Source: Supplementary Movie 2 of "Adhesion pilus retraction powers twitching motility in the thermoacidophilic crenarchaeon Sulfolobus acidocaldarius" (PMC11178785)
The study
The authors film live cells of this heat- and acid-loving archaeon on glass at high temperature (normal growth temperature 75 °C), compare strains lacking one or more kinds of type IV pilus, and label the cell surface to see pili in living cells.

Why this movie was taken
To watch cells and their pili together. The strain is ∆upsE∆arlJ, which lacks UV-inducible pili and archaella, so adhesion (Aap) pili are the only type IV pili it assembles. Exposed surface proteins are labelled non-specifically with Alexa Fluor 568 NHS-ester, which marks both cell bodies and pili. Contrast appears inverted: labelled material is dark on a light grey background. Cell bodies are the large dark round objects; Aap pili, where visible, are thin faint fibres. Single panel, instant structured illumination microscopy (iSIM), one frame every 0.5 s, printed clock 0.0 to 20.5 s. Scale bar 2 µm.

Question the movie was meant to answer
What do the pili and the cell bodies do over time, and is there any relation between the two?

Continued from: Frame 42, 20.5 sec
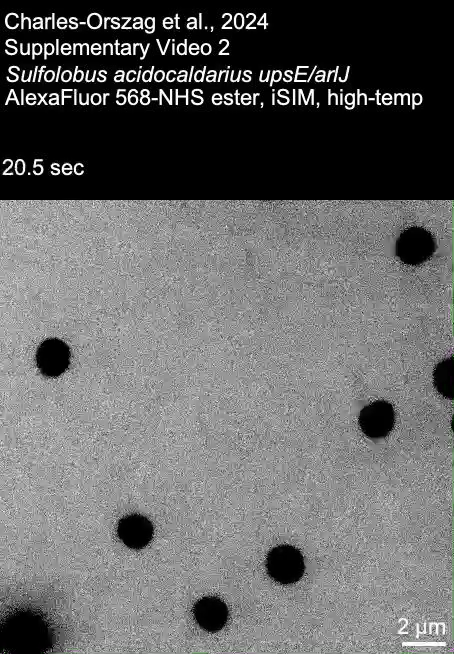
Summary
*Sulfolobus acidocaldarius* holds itself to hot glass with surface attachments, which in this strain probably include Aap pili. From 0.0 to 3.0 s the central cell bears three long fibres, probably Aap pili; the lower-right one changes from a wide arc to nearly straight. From 1.5 to 8.0 s the cell creeps about 1.7 µm up and right (near 0.3 µm/s, one slip at 6.0 s), ending about 1 µm closer to a glass-stuck spot on its upper pilus. Its neighbours differ in attachment. The bottom and upper-right cells stay almost fixed, while the left, lower-left and lower-right cells swing independently, all along one diagonal, and end within roughly 0.5 µm of where they began. Free bodies, probably cells carried by flow, pass at 7.5–9.0 s, roughly across that diagonal.

The central cell alone relocates. From 9.0 to 17.5 s it travels nearly 3 µm in one direction at 0.3–0.4 µm/s, probably pulled by a pilus. It stalls by 18.0 s, jumps, loses focus at 19.0 s and is probably recaptured by 19.5 s, ending about 8 µm from its start.

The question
The pili and the cell body change together, in a way that favours retraction, but the link is not fully resolved. During the 9.0–17.5 s run a straight fibre leads on the lower-right side, 30–50° below the path. Its visible length falls from at least 4 µm beyond the cell surface (9.0–10.5 s) to 2.5–3 µm (13.0–15.0 s) and about 1.5–2 µm (16.5–17.5 s), and it steepens from about 45° to 60°, as if pivoting on a fixed far end. A still fibre elsewhere remains visible, so total loss of label is not the cause, but the tip was never followed and dimming may contribute. The straight run and steady speed, unmatched by any neighbour, argue against diffusion or shared flow. The same paper's other movies agree: in the single-pilus movie of this strain a cell advances about 10 µm in 34 s, near 0.3 µm/s, along a fibre ahead of it that becomes shorter; and ∆*aapF* cells, lacking the Aap platform, only jitter in place for 5 min while Aap-bearing strains travel. So jitter needs no Aap pili, but travel does. The motor is not shown; archaea lack a PilT homologue, and AapE has been proposed to drive both assembly and retraction (PMC11607397).

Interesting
1. The central cell may switch from a slow run to rapid jumps (2–6 µm/s, 18.0–19.5 s). One pilus releasing could let another, stretched one snap the cell forward, like bacterial slingshots, about 20 times faster than pulls (PMC4263163). Confidence is low, since a detached cell could be carried by flow. Faster imaging with tracer beads would separate these.

2. Direction may come from several pili at once. The leading fibre never lay along the path, a trailing one was visible at 9.0–10.5 s, and lateral jitter almost vanished during the run, as in a cell held under tension from several sides. Confidence is moderate for the loss of jitter, low for the force balance. Brighter pilus-specific labelling would show every fibre's angle and length; the dye could also mark the species' non-retracting threads.

3. The central cell probably lost its upper pilus's attachment. The spot about 4 µm away stayed on the glass, yet the cell finished nearly 10 µm from it, so the fibre detached, broke or lengthened. Confidence is moderate that the attachment was lost, low on how. Stable labelling with a wash could reveal shed fibres.

